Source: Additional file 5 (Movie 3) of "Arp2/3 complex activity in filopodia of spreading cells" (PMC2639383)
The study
The authors let mouse embryonic fibroblasts (MEFs) attach and spread on fibronectin-coated glass. They study the Arp2/3 complex, which nucleates branched actin networks, and how it relates to the cell's two main kinds of protrusion: thin filopodia built on bundled actin, and broad, sheet-like lamellipodia.

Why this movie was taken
It is part of the live-imaging description of untreated cells, following work on fixed, antibody-labelled cells. A MEF transiently expresses the p21-arc subunit of the Arp2/3 complex tagged with GFP (green) and actin tagged with mRFP (red); yellow is where the two signals overlap. The actin signal was included to show where the filopodia are. Low-expressing cells were chosen after 60 min of spreading on fibronectin. Single merged panel, widefield fluorescence, one frame every 10 s, 101 frames (about 17 min if all were kept). No clock or scale bar is visible in the frames checked.

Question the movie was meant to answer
Where is the Arp2/3 complex in a living cell relative to actin, and does its distribution change over time?

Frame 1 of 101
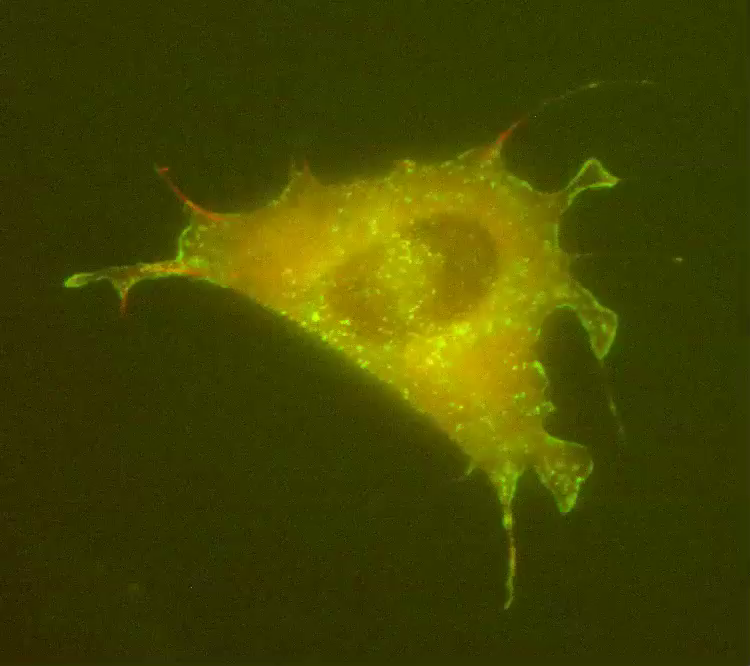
This fibroblast is building its edge with two kinds of actin array. The Arp2/3 complex, once activated by WASP/WAVE-family proteins, binds the side of an existing filament and nucleates a branch; in other motile cells, repeated branching makes the dense network that pushes a lamellipodium forward. Filopodia contain long, parallel, bundled filaments, and whether Arp2/3 helps to start or maintain them is debated. Here p21-arc-GFP reports the complex and mRFP-actin marks the filaments, so the movie can test whether Arp2/3 stays with one type of protrusion or shifts as protrusions change.

After an hour on fibronectin, the cell is spread but has no single leading front. Small fan-shaped protrusions extend from several corners, separated by concave edges and one long, smooth side. p21-arc lines the rims of these fans in a thin band, as expected if branching is concentrated at the membrane. Some thin spikes, notably at the upper left, are dominated by actin. The long, curved filopodium from the upper edge is different: actin dominates its base, but two discrete p21-arc patches sit on its outer shaft, so the separation is incomplete. Some thin extensions may be retraction fibres. p21-arc also forms many puncta through the cell body, possibly actin patches on endocytic vesicles. The diffuse overlap there probably reflects soluble protein in thick cytoplasm, not shared structures.

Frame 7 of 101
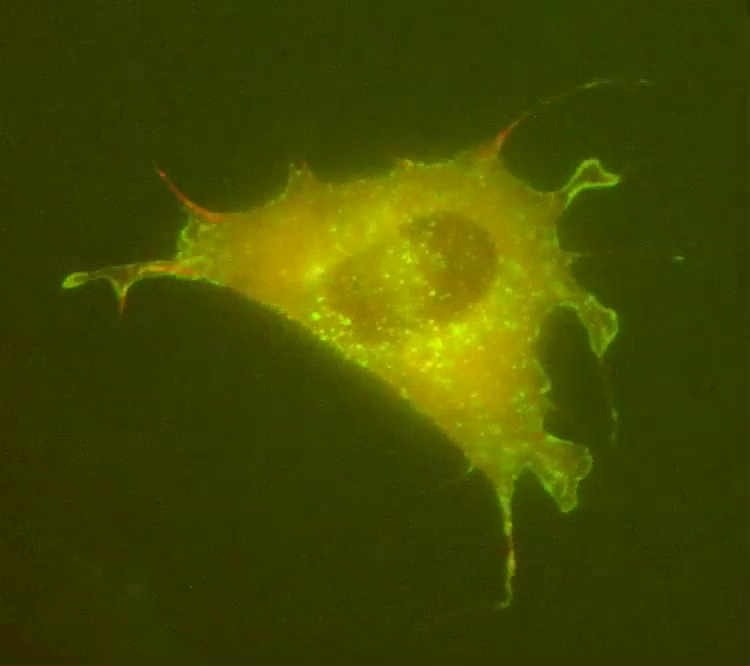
Over this first minute, the cell holds its shape while p21-arc redistributes inside it, so Arp2/3 location is changing faster than the outline. The corner fans keep their p21-arc rims yet barely advance. Branching there may be balanced by filament disassembly and rearward flow, although rim signal alone does not prove active nucleation. Along the concave edge between the two lower fans, a bright strip of p21-arc gradually breaks up and fades with little edge movement, perhaps as local activation drops.

Many small puncta in the body dim or shift, while the large ones near the long smooth side persist. This suggests at least two populations, probably brief actin patches and longer-lived vesicles or aggregates, though a slight focus change could account for some of the dimming. The upper-left spike stays rich in actin and poor in p21-arc, so its bundle has gained no detectable Arp2/3.

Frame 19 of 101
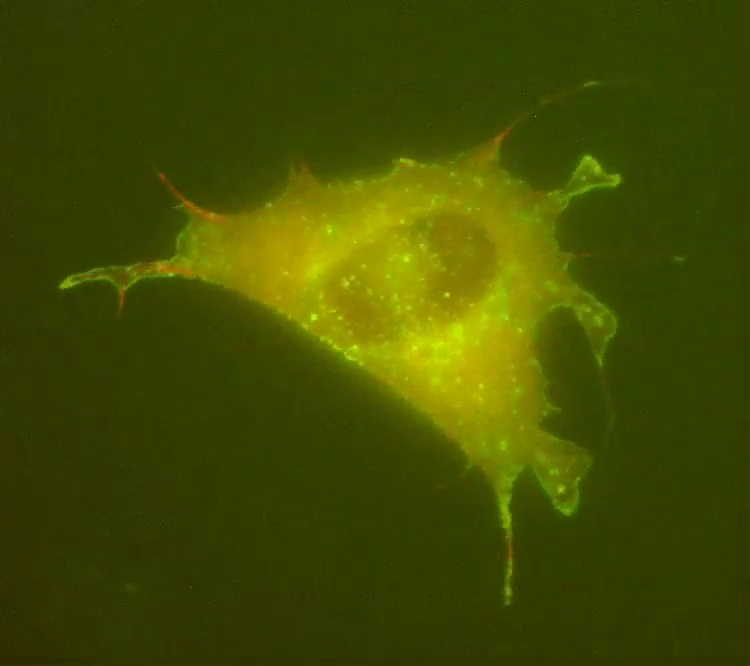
The cell is remodelling its existing protrusions rather than advancing, while p21-arc stays mostly at their membranes. The upper-right fan, already two-cornered, indents more deeply between its corners and its outer corner becomes blunt, yet its p21-arc rim remains. Branching probably continues there while parts of the edge advance and others pull back or fold. The two lower fans keep thinner or patchier rims and contain discrete puncta, so Arp2/3 is not evenly distributed along an edge.

On the long, curved filopodium, the outer p21-arc patch disappears within the first half minute, while the middle one stretches outward and then begins to slide toward the cell. Arp2/3 is therefore mobile on this bundle, probably carried by rearward actin flow or repeatedly lost and recruited. The upper-left spike remains dominated by actin, although a small p21-arc tuft appears beside its base. The straight, faint fibre farther right barely moves and keeps a p21-arc spot at its far end, perhaps a remnant on a retraction fibre.

The large puncta near the smooth side have mostly dispersed or dimmed, leaving one prominent, so my earlier claim that they persist holds only for that first minute. Turnover or movement is likely, with bleaching or focus drift possibly contributing.

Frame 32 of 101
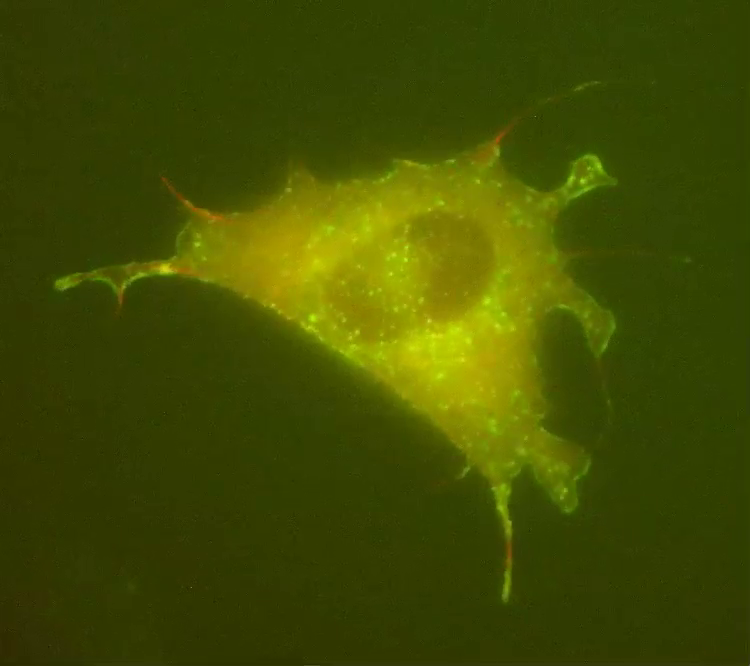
The fibroblast keeps reshaping its fans without advancing, and p21-arc follows the changing rims. The upper-right fan, notched two minutes ago, now has a rounder head still outlined by p21-arc, while the lower-right fan keeps the notch it already had and p21-arc brightens along that indented edge. Arp2/3 is probably exchanging or being re-recruited as each membrane stretch moves, although folding could also brighten a rim.

On the long, curved filopodium, the p21-arc patch slides toward the cell by about a tenth of the fibre's visible length, and a second patch appears farther out, near where the first one started. This favours repeated recruitment at a preferred site followed by rearward movement.

Beside the bottom process, the small p21-arc hook present from the start dims and then brightens again, so Arp2/3 can return to one site within two minutes. Meanwhile, tiny projections on the concave edge between the two lower right-hand fans shrink back. The bottom process keeps an actin-dominated middle between p21-arc-rich base and tip, so one thin extension can contain both arrays. The upper-left spike shortens slightly but gains no obvious p21-arc.

Puncta beside the nucleus rearrange, while the prominent one near the smooth side persists; a brief softening of focus makes individual lifetimes uncertain.

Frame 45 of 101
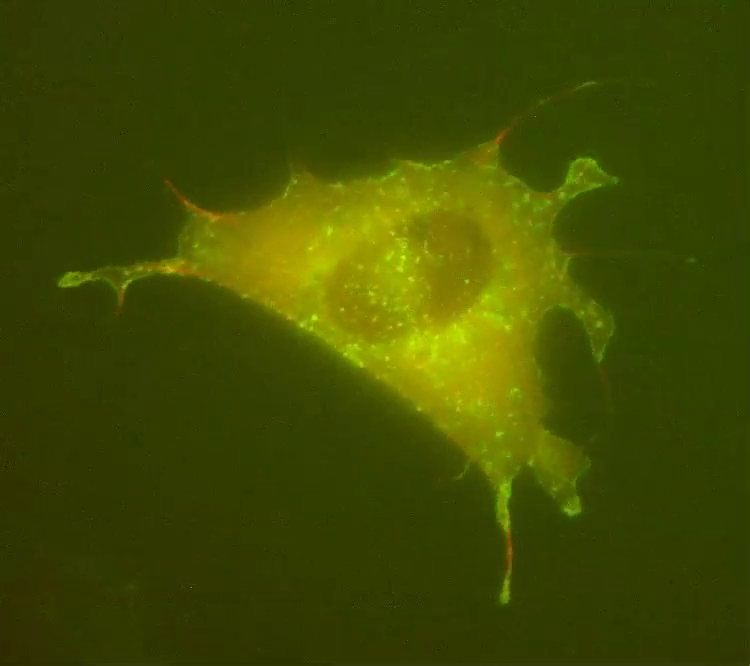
The fibroblast keeps its general outline while its protrusions narrow and p21-arc concentrates at their remaining ends. The upper-right fan flattens from a rounded head into a broad cap that keeps a p21-arc rim. The lower-right fan loses much of the p21-arc along its notch but keeps a bright patch at its lower corner. Arp2/3 is probably being released where activation falls and retained at the corner, though membrane folding there could also raise the signal.

The bottom process sharpens its division: p21-arc withdraws from the lower half of the shaft while actin stays, leaving a longer actin-dominated stretch between a p21-arc-rich base and a compact, brighter tip. The bundle therefore persists as Arp2/3 leaves it. On the long, curved filopodium, the inner p21-arc patch fades, and the outer one then slides toward the cell in its turn. The upper-left spike draws back slightly, still without obvious p21-arc.

The hook beside the bottom process dims without growing into a fan, so its p21-arc did not lead to a protrusion. Puncta beside the nucleus stand out more, many now overlapping actin, as expected for actin-coated vesicles; sharper focus may contribute.

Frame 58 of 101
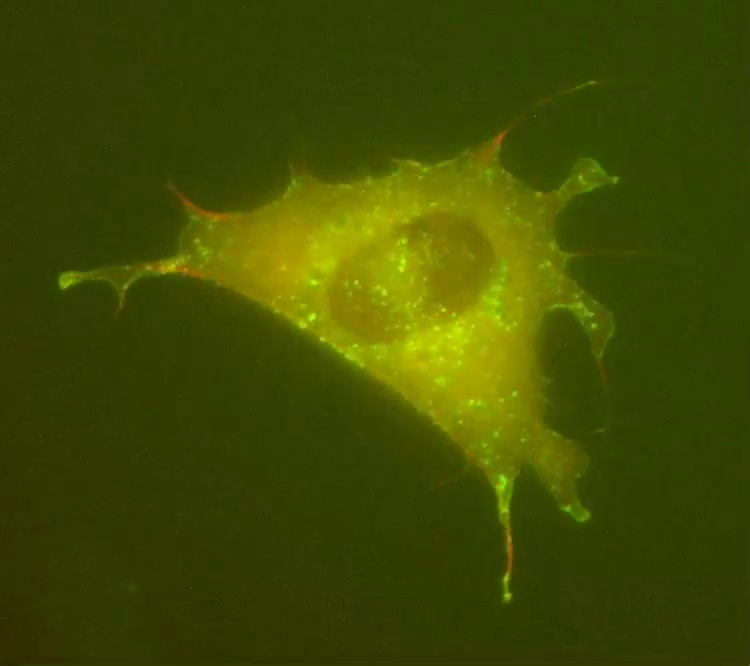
The fibroblast is drawing in by only a few per cent while Arp2/3 changes position within its protrusions. On the right-hand fan that carries an actin-rich spike, above the lower-right lobe, p21-arc brightens along the concave edge near the base while the outer rim stays faint, so recruitment has probably shifted along the same membrane. The upper-right fan loses about a fifth of its rim p21-arc while actin there changes little, and it shrinks slightly without collapsing. A full-strength rim is thus not needed to keep the fan extended over this time.

The hook beside the bottom process loses its remaining p21-arc early in the interval, leaving only faint actin-rich spikes. The bottom process keeps its actin-rich shaft and p21-arc at both ends, though the tip patch splits into a short streak and a terminal spot and some p21-arc begins to appear in the upper shaft. On the long, curved filopodium, the inward-sliding patch stalls and fades as a new one brightens farther out, repeating the earlier cycle.

Puncta gather along the lower-right side of the nucleus, while a row above the nuclear region persists. Some are thus probably longer-lived vesicle-associated structures, although focus drift may have revealed others.

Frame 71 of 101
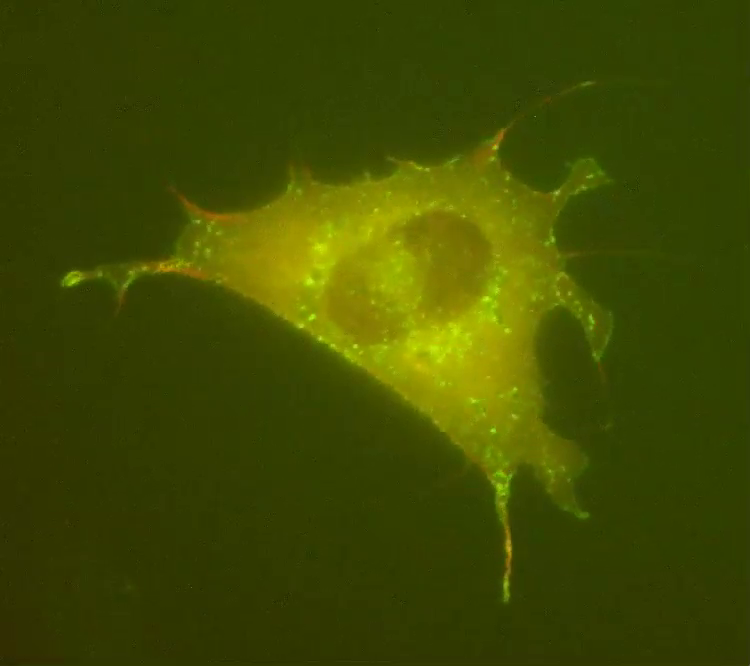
The fibroblast draws in slightly while a patch containing both Arp2/3 and actin moves along its bottom process. p21-arc fills the gap in the tip patch to make a streak, and a brighter spot in the upper shaft drifts toward the cell body. Actin brightens at the same spot, and the shaft stays actin-dominated, so this looks like a local thickening or a travelling patch, not conversion of the bundle to branched actin. Rearward flow or a vesicle could each carry it. The upper-left spike still gains no clear p21-arc, so the change is local.

At the long, curved filopodium, p21-arc increases at the previously actin-dominated base, and the patch on the outer shaft begins another slow slide inward.

In the right-hand fan with the actin spike, p21-arc along the concave edge first stays strong, then fades. A distinct spot remains where the spike begins, placing Arp2/3 at its base but not showing that it started the spike. The broad lower-right lobe also loses signal at its tip.

Puncta over the nuclear region blur out midway while those beside it persist, probably because focus moved away from the upper cell surface.

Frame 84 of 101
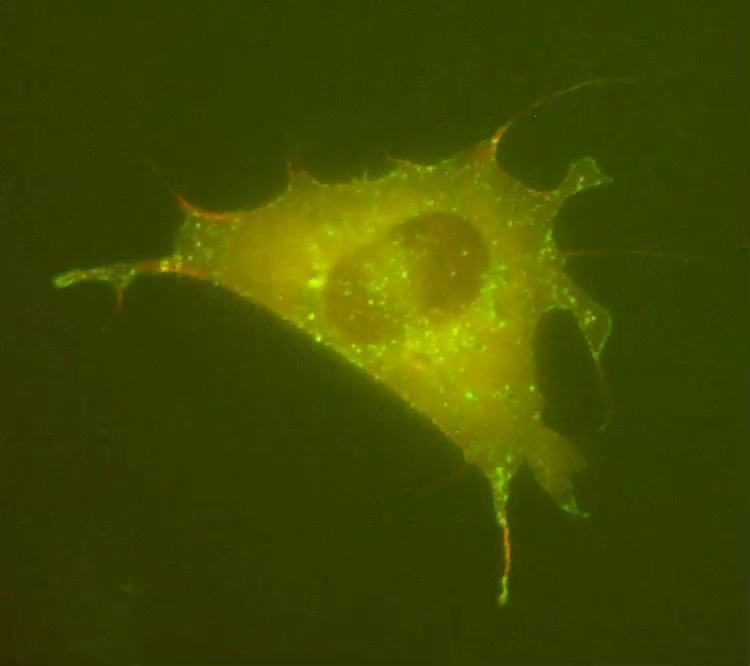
The fibroblast moves Arp2/3 back along its thin extensions without losing the actin beneath. In the bottom process, the p21-arc spot in the upper shaft slides farther toward the cell and dims by about a third, while actin falls less and p21-arc stays at the base and tip. A passing patch fits this better than lasting conversion of the bundle. On the long, curved filopodium, the outer patch also slides inward and is drawn out into a thin line, while p21-arc continues to build at the base. A small spike on the upper edge loses p21-arc near its base and remains visible as actin, so it does not need a strong Arp2/3 signal to persist.

Meanwhile, the left-hand process lengthens slightly and gradually. p21-arc spreads along its blunt end but becomes less concentrated there, as does actin, so branching may support this advance without any local build-up of Arp2/3. The right-hand fan keeps a thin p21-arc rim above its actin spike, while the lower-right lobe narrows and retains p21-arc mainly near its tip.

Puncta over the nucleus become distinct again, supporting a focus change rather than their earlier loss, while those toward the bottom process rearrange.

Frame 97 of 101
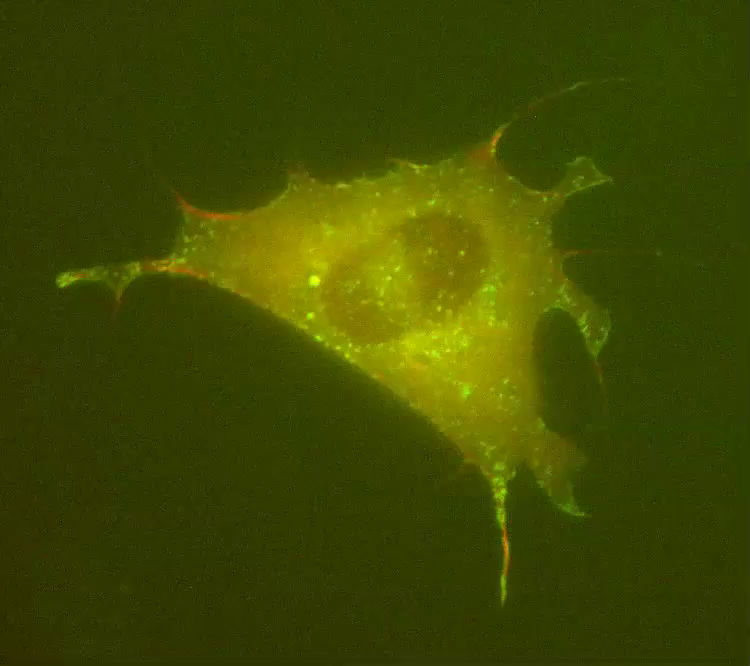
The fibroblast keeps its spread shape, with Arp2/3 still mostly at the bases and ends of its extensions. The bottom process keeps p21-arc at its base and tip around an actin-rich shaft, although the tip signal thins into a short streak, as expected if Arp2/3 exchanges at preferred sites while the bundle persists. On the long, curved filopodium, the drawn-out p21-arc patch gathers again at a point nearer the cell than before.

The left-hand process stops lengthening and pulls back slightly. p21-arc becomes more concentrated at its end, but actin does so at least as much, so the whole tip is probably compacting or folding rather than selectively recruiting Arp2/3. The upper-right fan draws into a flatter, pointed cap that retains p21-arc along its margin. The upper-left spike remains actin-dominated.

Beside the nucleus near the smooth side, an irregular p21-arc cluster that also contains actin signal becomes one compact, bright body and stays put, suggesting merging vesicles or an aggregate rather than a brief actin patch. Smaller puncta rearrange, but a change in image quality at the end obscures which truly disappear.

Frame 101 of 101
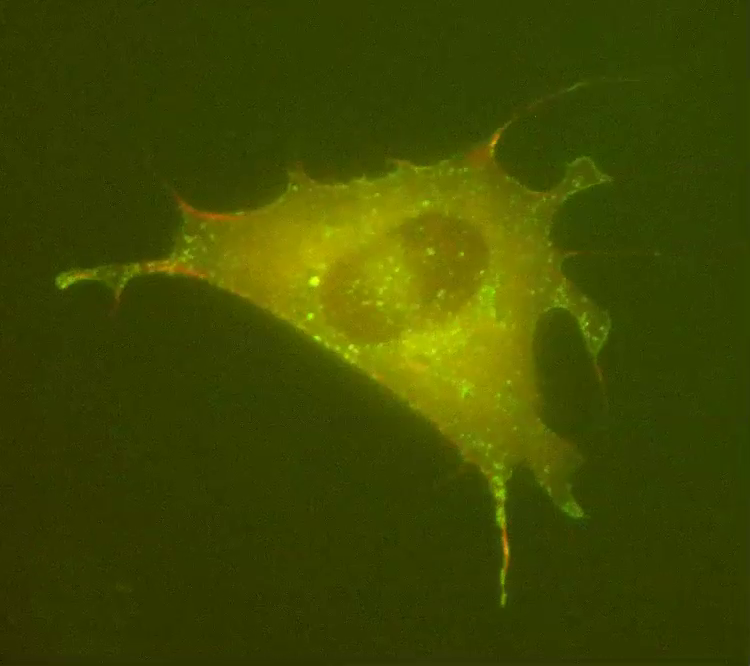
Over these last 40 seconds the fibroblast scarcely changes shape, and p21-arc makes only small local shifts. In the bottom process, the streak at the tip breaks into separate spots, while the base remains p21-arc-rich and the mid-shaft actin-rich. Actin at the tip dims along with p21-arc, so the tip is probably thinning or leaving focus rather than selectively losing Arp2/3. At the tip of the lower-right lobe, p21-arc spreads slightly from a thin rim into a broader band without clear advance. The upper-left spike remains actin-dominated.

Many puncta below the nucleus lose definition while some over it sharpen, so a small focus shift could explain much of this. The compact body near the smooth side persists, still favouring a vesicle cluster or aggregate.

Over the whole movie, Arp2/3 favours fan margins, extension bases and some tips, but the fan margins have lost a large part of theirs. It also occupies the long filopodium, where patches repeatedly appear on the outer shaft and slide toward the cell. Its distribution is dynamic, but the movie does not show whether it initiates filopodia.

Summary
This fibroblast, already spread on fibronectin, keeps its general shape for about 17 minutes while it remodels its edge and draws in by roughly 6% of its area. In other motile cells, Arp2/3 nucleates branched actin at the membrane, while filopodia contain parallel bundles. Here p21-arc lines the small fans and gathers at the ends and bases of extensions; actin dominates several thin spikes.

The fans lose Arp2/3 over time. The peak p21-arc signal in the upper-right fan's rim falls by about 40% between frames 1 and 101, against about 12% in the cell body, and by 9.5 min (frame 58) the lower-right lobe has lost most of its rim and keeps a patch at its lower tip. On the long, curved filopodium, p21-arc patches slide toward the cell at about 1.5 to 4 min, 7 to 8 min and 10 to 15 min, each after a patch brightens on the outer shaft. In the bottom process, p21-arc occupies base and tip around an actin-rich shaft; a spot containing p21-arc and actin appears in the shaft near 9.5 to 11.7 min (frames 58 to 71), drifts toward the cell, then dims by 13.8 min (frame 84). The upper-left spike shortens without gaining clear p21-arc. Arp2/3 is probably exchanging and being re-recruited locally.

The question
The movie answers most of this. Arp2/3 concentrates along fan margins (frames 1 and 19), at the base and tip of the bottom process (frames 58, 84 and 101), in discrete patches on the long filopodium (frames 1, 32, 58 and 97) and in cytoplasmic puncta. It is weak or undetected in the actin-rich upper-left spike throughout, so filopodia-like extensions differ and the two arrays are not strictly separate. Its distribution clearly changes: compare the fan rims in frames 1 and 84, the filopodium patches from frame 10 to 26, or the filopodium's base, where p21-arc rises relative to actin between frames 58 and 84. Signal reports location, not nucleation. The movie shows one cell, with focus drift and some bleaching, some extensions may be retraction fibres, and no filopodium is clearly followed from its start, so a role in initiation remains open. In other work, fibroblasts that lost nearly all Arp3 still made numerous filopodia (PMC7882613).

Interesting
First, p21-arc patches on the long filopodium repeatedly arise on the outer shaft and move toward the cell. Rearward flow of the bundle, a motor or vesicle, or successive binding could each do this. In cells forming myosin-X-induced filopodia, Arp2/3 also moves along the shaft and collects at the tip (PMC5651867). I am confident of the movement, not its cause. Photoactivated p21-arc beside actin speckles and a fascin marker would show whether the patch travels with the filaments.

Second, fan rims lose p21-arc faster than bleaching of the cell body can explain, while actin there changes less. Branching signals may decline as spreading ends, or the thin edges may leave focus. I am fairly sure of the loss. A WAVE-complex marker in TIRF would test the first idea. Rim signal also does not track advance simply: the left-hand process lengthens as p21-arc at its end becomes less concentrated, then p21-arc and actin rise together as it pulls back (frames 71 to 97), probably by compaction.

Third, a loose p21-arc cluster near the smooth side becomes one compact body (frames 84 to 101). This could be endosome fusion or an overexpression aggregate; confidence is low. Confocal imaging with endosomal and WASH markers, and endogenous Arp2/3 staining, would distinguish them.

